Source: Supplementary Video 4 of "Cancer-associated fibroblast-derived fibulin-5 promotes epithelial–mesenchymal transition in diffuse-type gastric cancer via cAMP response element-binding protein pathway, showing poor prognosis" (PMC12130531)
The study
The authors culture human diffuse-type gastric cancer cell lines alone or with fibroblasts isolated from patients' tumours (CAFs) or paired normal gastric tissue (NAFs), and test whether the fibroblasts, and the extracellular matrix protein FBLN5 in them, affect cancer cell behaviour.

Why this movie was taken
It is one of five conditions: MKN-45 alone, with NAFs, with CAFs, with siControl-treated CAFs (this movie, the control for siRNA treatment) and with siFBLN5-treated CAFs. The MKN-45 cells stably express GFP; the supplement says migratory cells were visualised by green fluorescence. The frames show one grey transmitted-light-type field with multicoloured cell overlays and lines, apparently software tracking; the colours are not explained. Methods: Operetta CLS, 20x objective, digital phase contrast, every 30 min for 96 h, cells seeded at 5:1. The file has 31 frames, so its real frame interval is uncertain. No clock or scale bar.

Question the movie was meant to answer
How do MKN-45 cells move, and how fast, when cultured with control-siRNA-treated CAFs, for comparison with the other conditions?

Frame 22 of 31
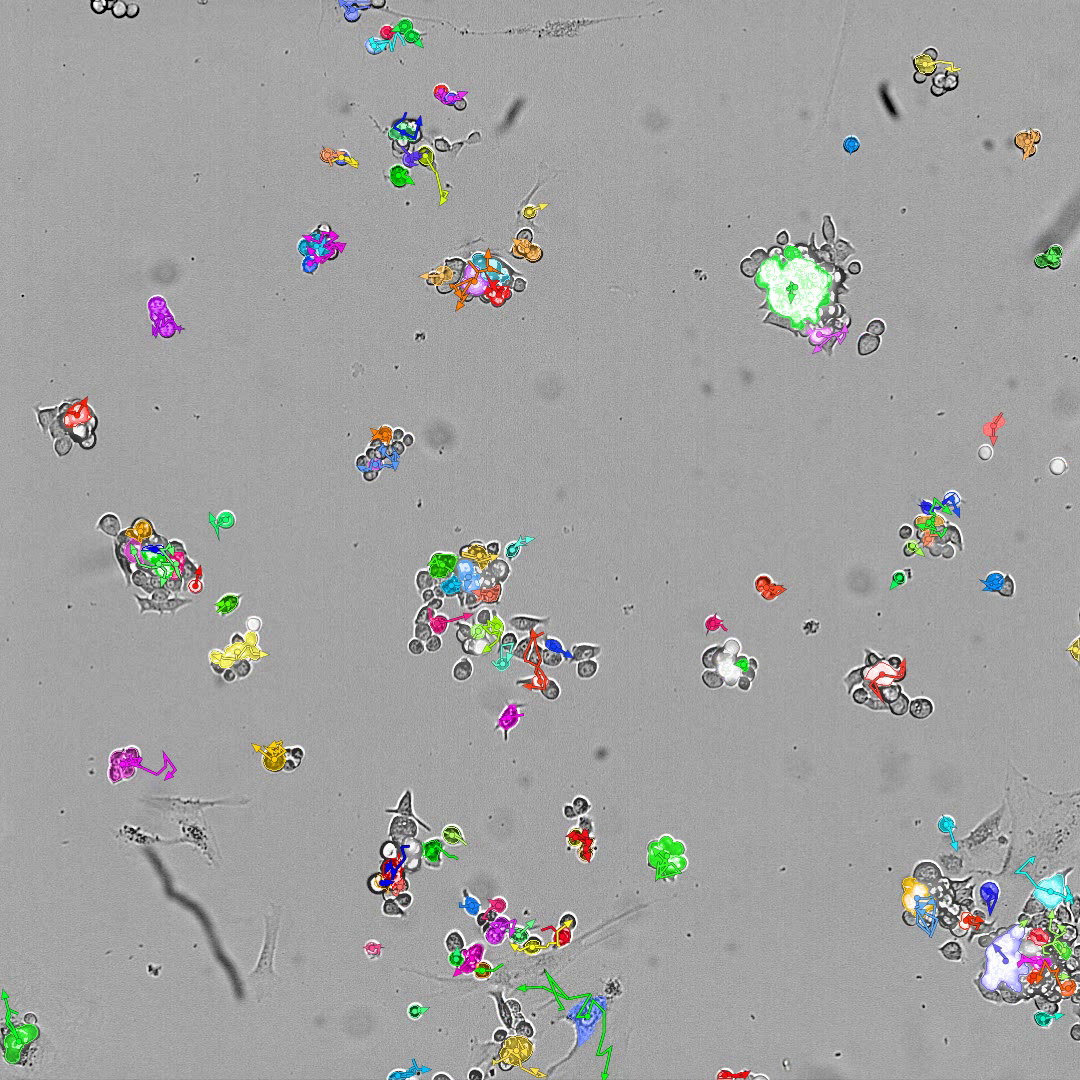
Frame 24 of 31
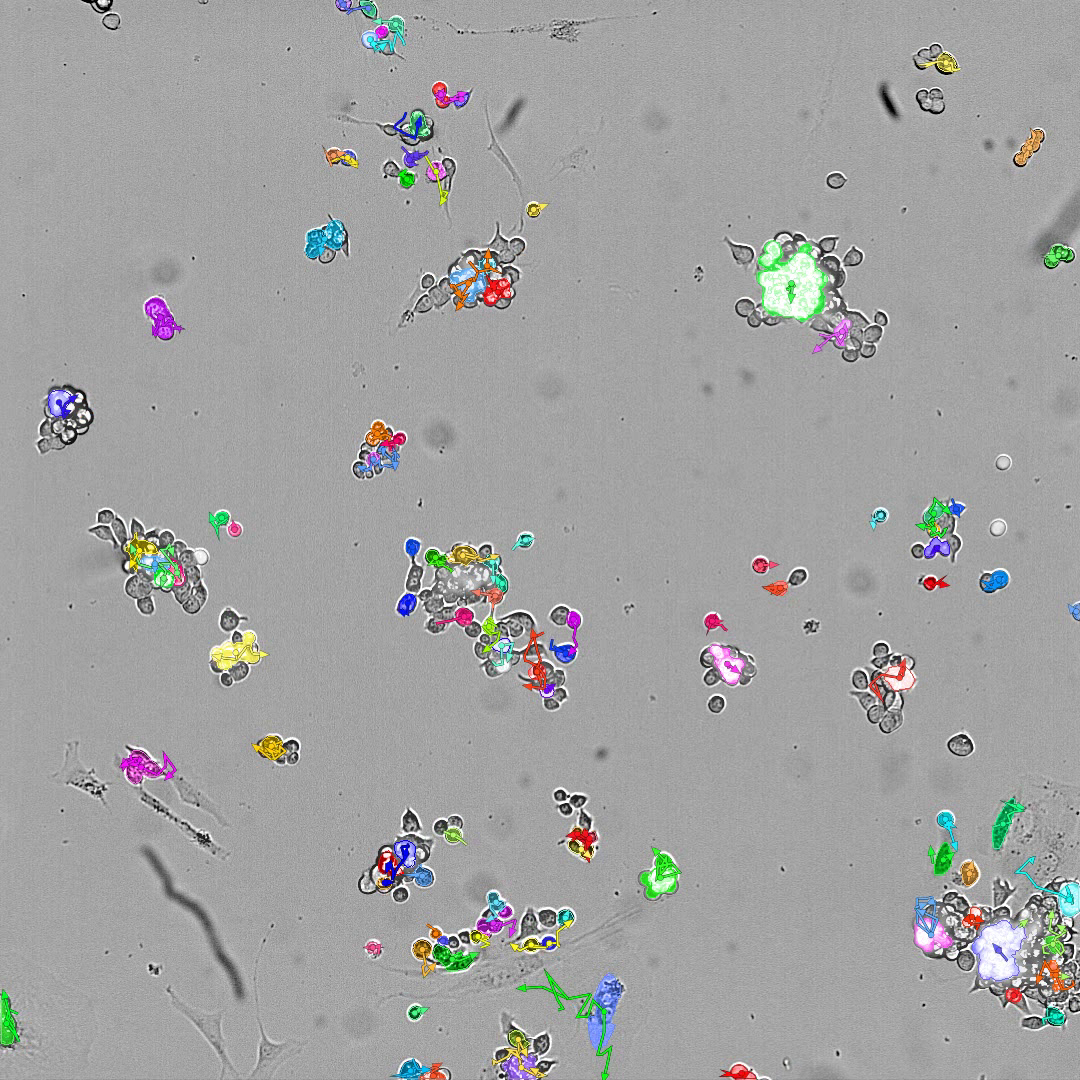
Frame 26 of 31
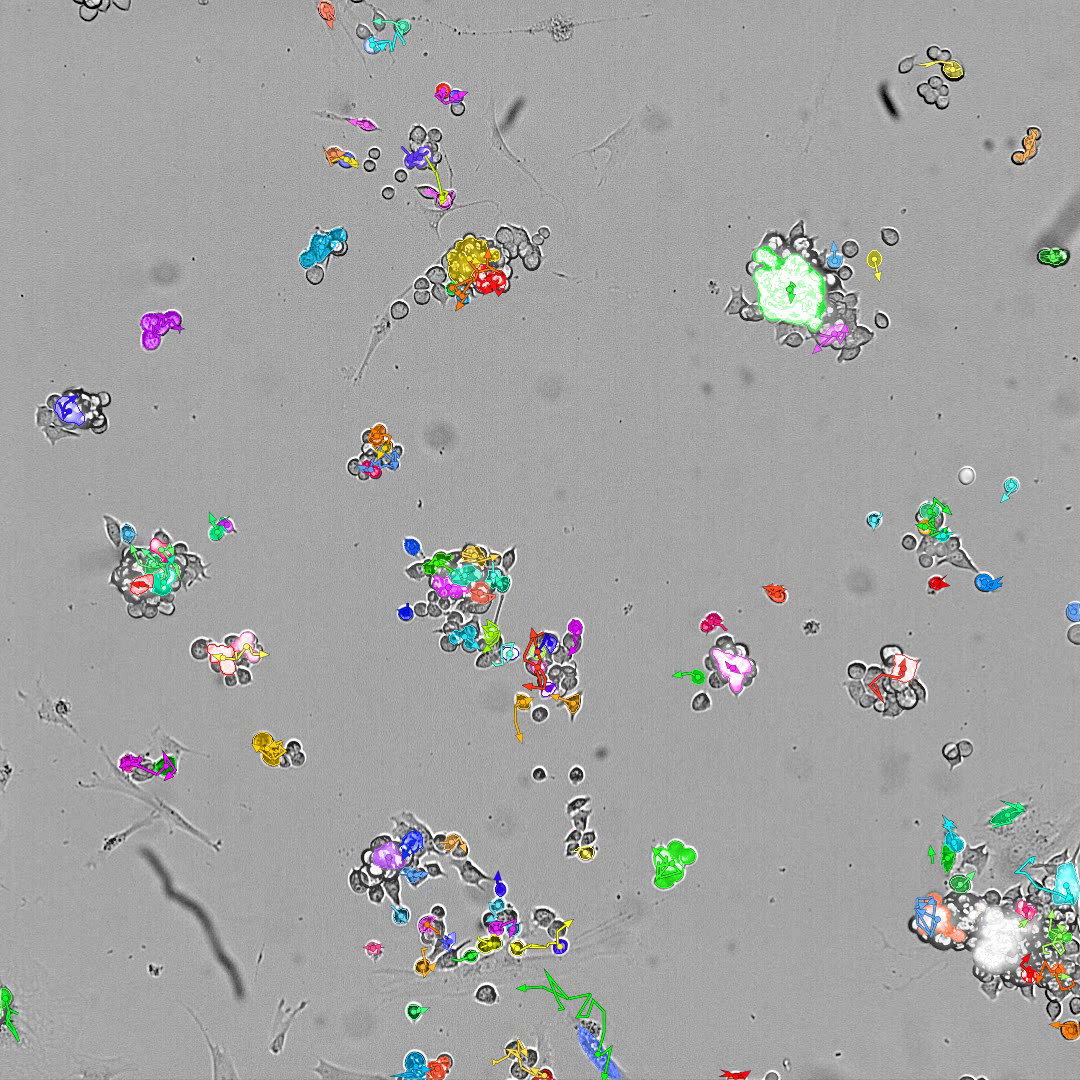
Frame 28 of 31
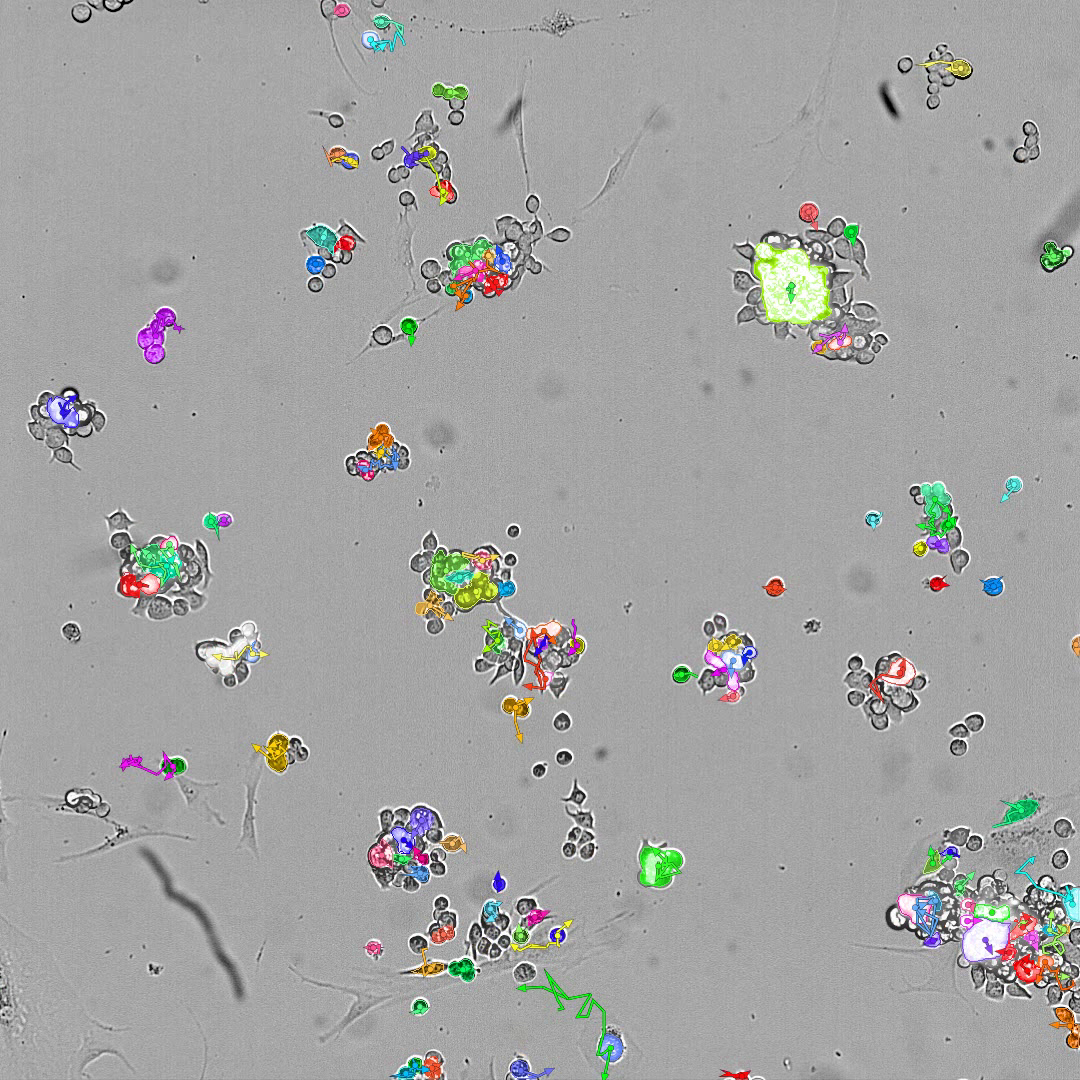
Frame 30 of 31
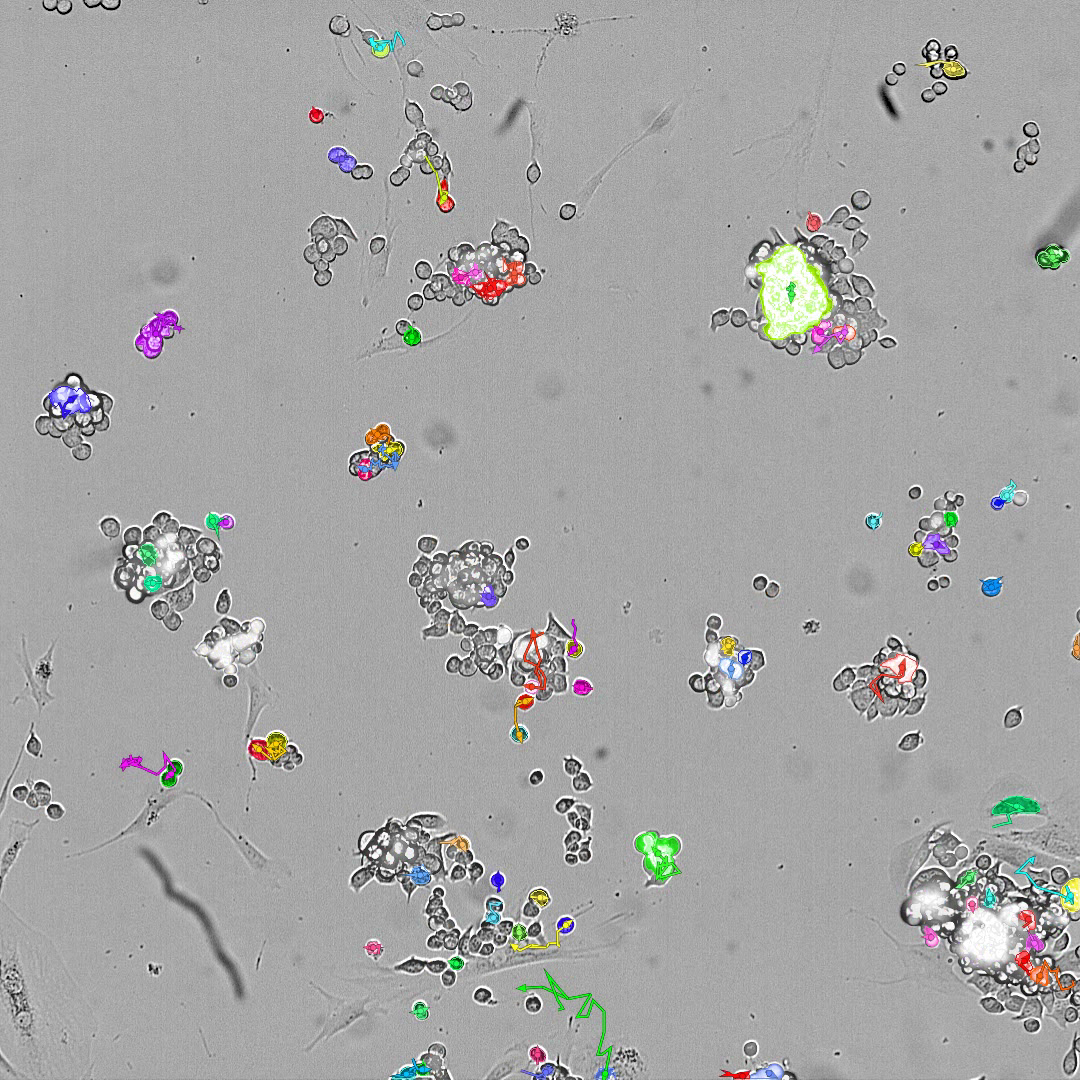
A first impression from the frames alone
A long-stationary cancer group is pulled apart and carried off by a fibroblast, leaving a cell behind. The group holds its place for most of the movie, is drawn into a line once fibroblasts crowd beneath it, and then several cells move about five cell diameters as a compact unit while at least one remains. Keeping a compact shape during transport favours carriage over crawling. The delay followed by sudden movement suggests a threshold, where fibroblast traction finally exceeds cell-cell or cell-dish adhesion (inference). Several carried cells lack outlines in frames 27-28, so automated speed may miss the largest displacement. Collective carriage would be a different mechanism from increased cancer-cell motility, and the paper's comparison may mix them.

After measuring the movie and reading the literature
Cancer cells seem to ride on a fibroblast
In one event, a small group of gastric cancer cells that had stayed still for most of the film split when fibroblasts reached it: a few cells moved about seven cell widths, probably on or pulled by a fibroblast, and then stopped, while the automatic tracker followed the cells left behind.

The deciding tests, labelled fibroblasts, short intervals and adhesion blockade, cannot be run on these files, so what follows is one well-seen event with an inferred mechanism.

MKN-45 cells grow as rounded colonies that mostly stay put without fibroblasts: in the monoculture movie the median three-frame displacement of a segmented group is under 3 px and the 99th percentile 35 px, though 1 of 457 reached 90 px and was not inspected, and single cells sometimes crawl. The colony here stays in place for twenty-three frames while growing from one cell to about five.

A fibroblast process touches it by frame 20 and a cell body by frame 23, with no transport. In frame 25 the colony is stretched into a line between fibroblasts. In frame 27 three or four cells sit on the middle of an elongated fibroblast, and one cell remains near the old site. The displaced cells move about 27, 40 and 44 px in successive frames, roughly seven cell diameters, then stop. Drift is at most 0.2 px, so the event is real.

Carriage or pulling is the likeliest reading, about 65%. Against it, a fibroblast is seen under the cells in only two frames, and its identity cannot be followed. In the CAF movie about ten rounded cells advance with a fibroblast edge, but they also rearrange and split. Co-movement appears in 2 of 3 other co-culture movies, one event each, chosen by their long tracks; the siFBLN5 example is a pair judged by eye. At two of three inspected contact sites in the siControl movie no group was carried off. Crawling along the fibroblast remains possible. The 'threshold' idea is not supported.

The measurement warning is partly right for this colony: the displayed track passes to the cells left behind, and the displaced cells restart as a new object. Elsewhere an apparent fibroblast is tracked like a cancer cell. The net effect on Fig. 3i is unknown.

In the passages and Fig. 3 that I read, the paper reports only mean speed as cancer-cell migration; supplementary figure images were not viewed. The nearest paper, PMC6342997, shows MKN-45 binding fibroblasts in 2D and other cancer cells travelling on fibroblasts; PMC10431708 states that fibroblasts can pull cancer cells; PMC3888433 and PMC4695876 show physical and fibroblast-led interaction in gastric cancer. What is left as new is a colony split and a piece moved and left on a flat dish, seen once.

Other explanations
1. Active crawling of cancer cells along a fibroblast used as a path (about 28%). For: published for Panc-1 and A549, and MKN-45 bind and spread on fibroblasts (PMC6342997); points (a) and (c) above. Against: cells stay rounded and grouped and the fibroblasts themselves move. Mixed riding and crawling is possible; relative velocity could not be measured here.
2. Independent crawling on the dish or a secreted factor only (about 7%). For: single cells in Video 1 crawl, and 1 of 457 group displacements reached 90 px (uninspected). Against: the move coincides with fibroblast contact.
3. Drift, refocus or splice: excluded (drift at most 0.2 px, debris and neighbours fixed).
4. Other cells mistaken for the carried group: unlikely for frames 27-28 in an otherwise empty area; possible for one or two of the five cells in frames 29-30, since division or joining would look alike.
5. Overlay artefact: excluded as cause, because the cells are seen in grey.

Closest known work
PMC6342997 (opened): nearest. Cancer cells including MKN-45 (Fig. S2c) adhere to fibroblasts in 2D; Panc-1 and A549 migrate on fibroblast protrusions 'like trains', by integrin alpha5beta1-fibronectin. Same: cell line and direct binding. Left as new: a resting colony split and a multicellular piece displaced with a fibroblast and left on the dish, seen once here.
PMC3888433 (opened): scirrhous gastric cancer cells with patient fibroblasts on 3D Matrigel; fibroblast protrusions draw two clusters together. Differs: 3D, gathering rather than splitting.
PMC4695876 (review, opened): fibroblast-led co-invasion needs contact. Differs: 3D, following rather than riding.
PMC10431708 (opened): fibroblasts leave membrane tracks that guide cancer cells; also states that CAFs can physically pull cancer cells so that CAF migration directly influences theirs. This already covers the general idea.
PMC5831988 was tried from memory and was not readable; not used.

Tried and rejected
Drift, focus or splice as cause: rejected. Automatic linking in the siControl movie (p95 27 px) not used as evidence, because fibroblasts and merging colonies are segmented too; so there is no event rate for any co-culture. Outliers in Video 1 were listed with areas but not viewed singly. 'Threshold' rejected for n=1 and coarse time. FBLN5 dependence: not tested; a pair moving with a fibroblast in Video 5 only shows that co-movement is not abolished there, where FBLN5 mRNA was about 45% of control (Fig. 3f bar). Video 2 group not counted: the granular body changes sides and trails, and could be debris or a dying cell dragged by the cancer cells.

